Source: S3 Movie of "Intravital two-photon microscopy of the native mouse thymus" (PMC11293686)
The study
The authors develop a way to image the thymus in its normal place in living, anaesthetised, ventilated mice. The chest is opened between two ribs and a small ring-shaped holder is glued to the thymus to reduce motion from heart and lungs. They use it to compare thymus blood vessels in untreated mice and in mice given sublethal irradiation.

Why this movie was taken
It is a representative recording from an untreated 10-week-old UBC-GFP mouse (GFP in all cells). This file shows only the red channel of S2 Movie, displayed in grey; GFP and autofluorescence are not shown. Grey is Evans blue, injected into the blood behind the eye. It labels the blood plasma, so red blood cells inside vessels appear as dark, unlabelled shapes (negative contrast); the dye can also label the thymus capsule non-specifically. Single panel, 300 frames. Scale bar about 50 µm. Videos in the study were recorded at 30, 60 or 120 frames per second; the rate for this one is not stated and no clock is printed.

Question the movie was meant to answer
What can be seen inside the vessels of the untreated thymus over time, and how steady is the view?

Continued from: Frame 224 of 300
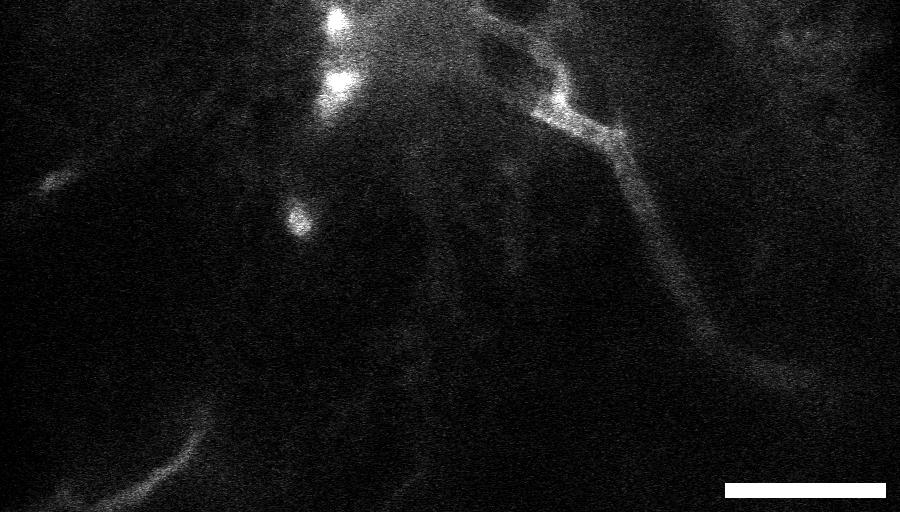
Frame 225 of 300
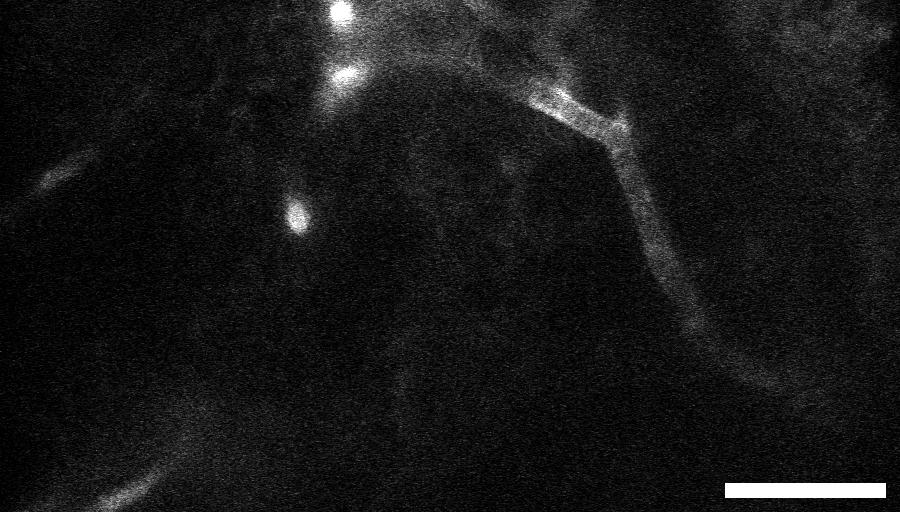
The thymus is still jolted as this frame begins, and settles before it ends. The region scanned first is displaced: the curved branch loses more than half its signal, the arched limb emerges as a continuous, faint path from the junction to the bright elongated vessel, and both that vessel and the bend shift by about 2–3 µm. The capillary's far end and the strand at the opposite edge, scanned later, are already back in place. Together with the second half of frame 224, the excursion therefore lasts about one frame's time, 8–33 ms, and no vessel opened or closed.

The same brief excursion occurred at frame 19, also close to a branch peak, so the jolt may be timed to the swing, but no swing between them shows one. That makes a regular breath on top of a heartbeat unlikely. A twitch or gasp fits better, and because both excursions last almost exactly one frame, a recording fault is also possible.

The connecting segment now has brighter edges around a darker core. This fits red cells travelling along the axis inside a thin plasma sleeve, seen as focus cuts nearer the vessel's middle, though dye on the endothelium could look similar. The parenchyma gains no dye.

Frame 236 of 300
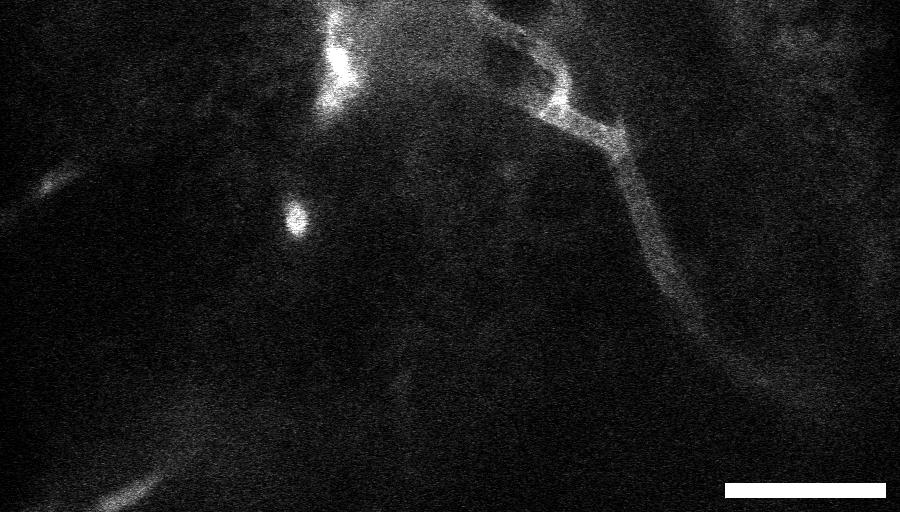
Red cells in the connecting segment are now clear enough to follow. Around frames 229–234, plasma bands separate dark patches about 4–5 µm across, close to a mouse red cell's size, and the whole series steps toward the junction by about 2.5 µm per frame. Flow is slower than the 4 µm per frame of the early movie, but its direction is the same. By 236 a plasma-rich stretch has followed and the segment looks more even.

In the bright elongated vessel, the slow dark gap moves on, away from the isolated oval. Plasma advances behind it from the lower part as a bright tongue, so the two separated bright bodies join again. The change comes from blood moving through one vessel and is not explained by a different cut through a fixed object.

The thymus is back in place by frame 226, so the jolt left the branch open. The slower swing continues: the branch fades near 231–232 and is sharp and continuous again by 236, about two swings of 11.4 frames after its peak at 213–214. The jolt therefore interrupted the rhythm without resetting it, although its cause remains open. The parenchyma gains no lasting dye.

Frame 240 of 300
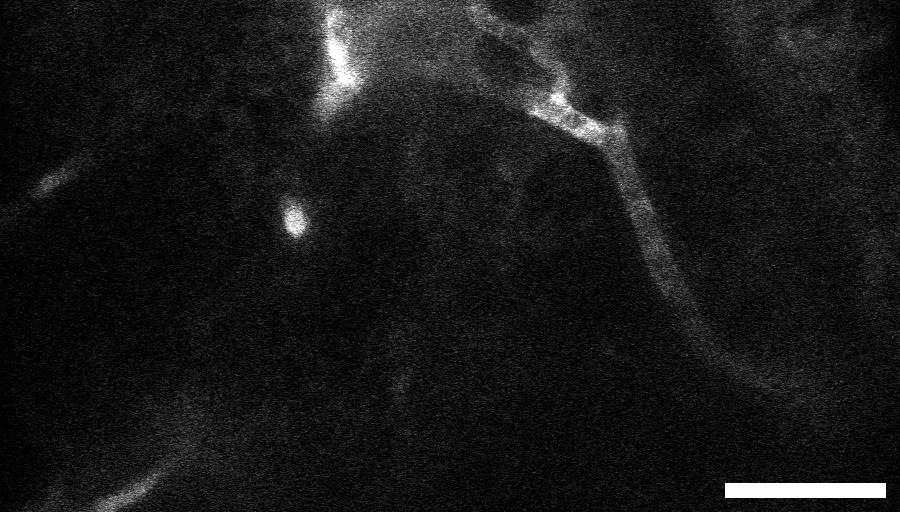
Blood in the connecting segment moves on toward the junction at a little over 2 µm per frame. Plasma fills the stretch from the bend, brightest near the bend at frame 239, and at frame 240 it outlines one or two dark, rounded patches about 4–5 µm across. These are probably red cells, carried just ahead of the plasma-rich stretch. A plane nearer the vessel's middle could make them clearer.

The thymus is on the slower, fading part of its depth swing, and no jolt interrupts it this time. The curved branch dims and thins step by step from its peak near frame 236 but stays traceable into the junction. This matches the gradual fade after earlier peaks and supports an uneven stroke. The bend stays within a few tenths of a micrometre, so the motion is almost entirely in depth, with no sign of the branch constricting.

In the bright elongated vessel, plasma continues to replace the slow dark gap, which is now near the end furthest from the isolated oval.

The faint round profile in the parenchyma now seems to have a short tail, which slightly favours an out-of-focus capillary over a cell. No lasting dye accumulates outside the vessels.

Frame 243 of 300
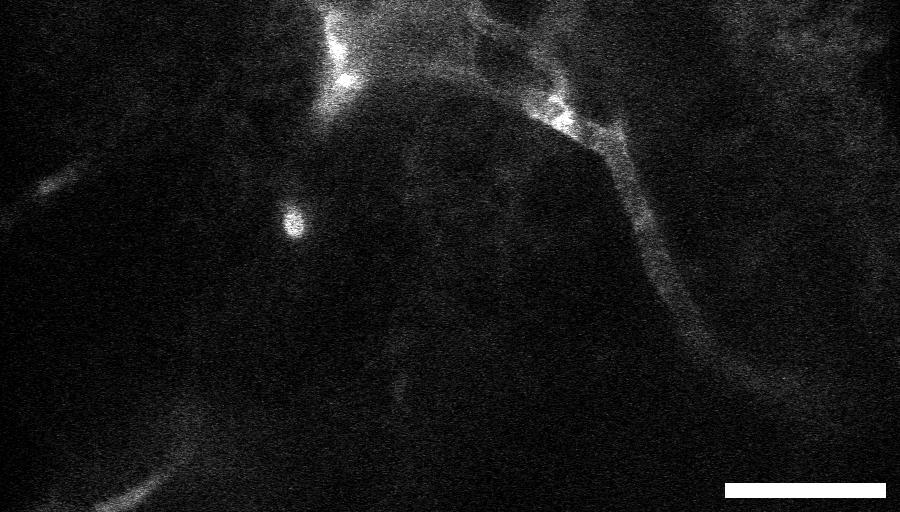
Blood in the connecting segment carries a plasma-rich stretch from the bend to the junction. Its bend-side edge draws back from the bend step by step, leaving a dimmer, mottled stretch behind and the strongest signal at the junction, as expected if red-cell-rich blood follows a plasma gap. The pattern covers roughly 8 µm in three frames, about 0.08 mm/s at 30 frames per second or 0.3 mm/s at 120, slower than the similar passage at frame 31. A dark rounded patch about 4–5 µm across, probably a red cell, rides just ahead of the brightest plasma and can be followed from mid-segment at frame 240 to the junction.

This passage comes while the curved branch is fading, whereas at frame 31 the branch was sharp, so focus explains neither.

The arched limb becomes slightly easier to trace, as the depth swing predicts. The capillary stays open, and the parenchyma gains no lasting dye.

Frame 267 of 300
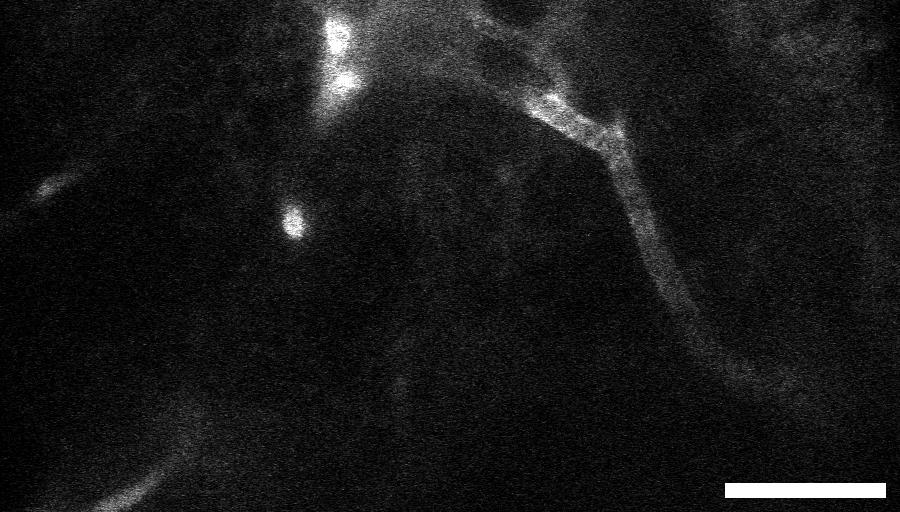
The capillary's blood drains through the junction into the arched limb and on to the bright elongated vessel. The plasma-rich stretch that reached the junction by frame 243 enters the limb by about 249, moves along it through 252–258 and fades toward the bright vessel near 262. Red-cell-richer blood follows it through the junction. Flow into the junction has slowed to about 2.5–3 µm per frame.

In the bright vessel, narrow dark streaks cross from about frame 252 onward, each moving away from the isolated oval at roughly 1 µm per frame, faster than the large gap before them. They are probably red cells, alone or in small groups, and they again divide the vessel into two bright parts, so the division comes from moving blood.

The untreated thymus keeps its vessels grossly intact: the capillary, bend and junction hold their course and width to within a micrometre or two, and the parenchyma gains no lasting dye in this 0.2–0.8 s. The depth swing keeps time, with the branch peaking near frames 259–261 and no jolt. The faint round profile and its tail are clearest near that peak, again favouring an out-of-focus capillary over leaked dye.

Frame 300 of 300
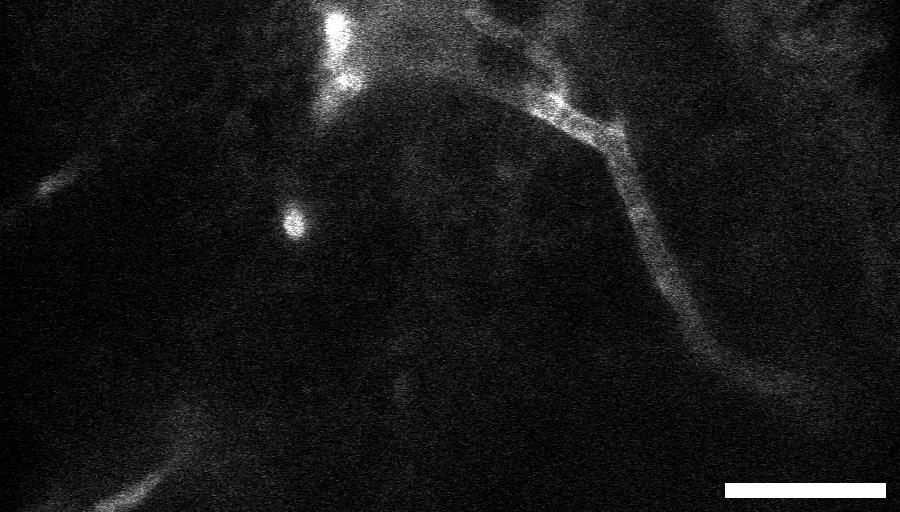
The untreated thymus ends the recording with the same vessels open and perfused. The capillary, bend and junction keep their course and width, and the background signal in the parenchyma ends within 1% of its starting level. The whole movie lasts only 2.5–10 s, so it argues against gross leakage but cannot exclude a slow leak.

Blood still flows toward the junction, but at about 2 µm per frame, half its early speed, so plasma patches and dark, red-cell-rich stretches can now be followed for many frames along the capillary. The vessel has not narrowed, so the slowing probably reflects lower driving pressure or higher resistance elsewhere in the network.

The depth swing still keeps time. The curved branch is faint near frame 290, continuous by 292, sharpest near 294–295 and dimmer again by 300, about three 11.5-frame swings after frames 259–261. Over the whole recording a second, weaker rhythm of about 7.3 frames also moves the tissue, so breath and heartbeat are probably both present, the slower one being the breath. The holder therefore leaves a view steady to a few micrometres sideways, limited mainly by repeating depth motion.

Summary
Fine vessels supply the thymus, and red cells exclude Evans blue, so moving blood shows as dark and bright stretches in labelled plasma. Throughout the 300 frames (2.5–10 s), blood runs one way: from the capillary's far end past the bend to the junction, through the arched limb and into the bright elongated body, which is therefore a perfused vessel. Plasma-rich stretches make the passage near frames 31–42, 90–104, 141–153 and 245–262.

Flow slows by half. The advance in the capillary is about 4 µm per frame until roughly frame 180, 2.75 by 200–260 and 2 at the end, while the vessel keeps its width. Red-cell-sized patches (4–5 µm) can be followed toward the junction at 229–234 and 239–243.

In the bright vessel a dark gap creeps away from the isolated oval (about 208–250), and faster dark streaks follow at 252–270. The tissue swings in depth every 11.5 frames, with one-frame jolts at frame 19 and across 224–225.

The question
The movie answers most of it. Labelled plasma, red-cell-sized gaps and the direction and relative speed of flow are visible; direction in the curved branch is not. Absolute speed needs the frame rate: 4 falling to 2 µm per frame is 0.12 to 0.06 mm/s at 30 frames per second and four times that at 120. Parenchymal signal starts and ends within 1%, so gross leakage is absent, but a slow leak cannot be excluded in 10 s or less.

The view is steady to about 1–2 µm sideways, apart from roughly 3 µm in the jolts, and the start and end positions agree within a few tenths of a micrometre. Repeating depth motion is the main limit: the branch is sharp at 18, weaker at 58, half lost at 225 and gone at 19.

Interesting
1. A leukocyte with red cells behind it? The slow gap is about 8 µm long and advances about 0.5 µm per frame. The matching GFP recording shows a GFP-bright object about 6 µm across moving the same way at about 210–250, roughly 6 µm ahead of the gap. A leukocyte slowed in the vessel, with red cells packed behind it, would look like this; in brain capillaries, adherent leukocytes are a main cause of stalls [PMC8754422]. Upstream flow falls from about frame 180 onward, as this object approaches and passes, but does not recover after it has gone, so cause and effect are unproven. Leukocyte and red-cell labels would test it.

2. Drainage route. The order capillary, junction, limb, bright vessel is now well supported. Stretches seem to move somewhat faster in the limb than in the capillary in most early windows, which could mean that the curved branch also feeds it. The bright vessel may be a venule, and its slow apparent flow may partly reflect a steep course in depth. A depth stack, fast line scans and venous markers could settle this.

3. Breath, heartbeat and jolts. Two independent rhythms move the tissue: 11.5 frames (strong) and 7.3 frames (weak). At 30 frames per second these would be about 157 and 248 per minute, plausible as ventilator and slowed heart; ventilated anaesthetised mice elsewhere ran near 2 Hz breathing and 5 Hz heart [PMC6079295]. At 120 the faster one would be near 990, too fast for a mouse heart. The irradiated recording has a similar main period (11.2 frames) and a different second one (about 8.1), as a shared ventilator setting would give if the frame rate matched. This favours breath for the main swing, with moderate confidence. The jolts follow neither rhythm and each lasts about one frame, so a gasp, a twitch or a recording fault are all possible. ECG and airway pressure would decide.

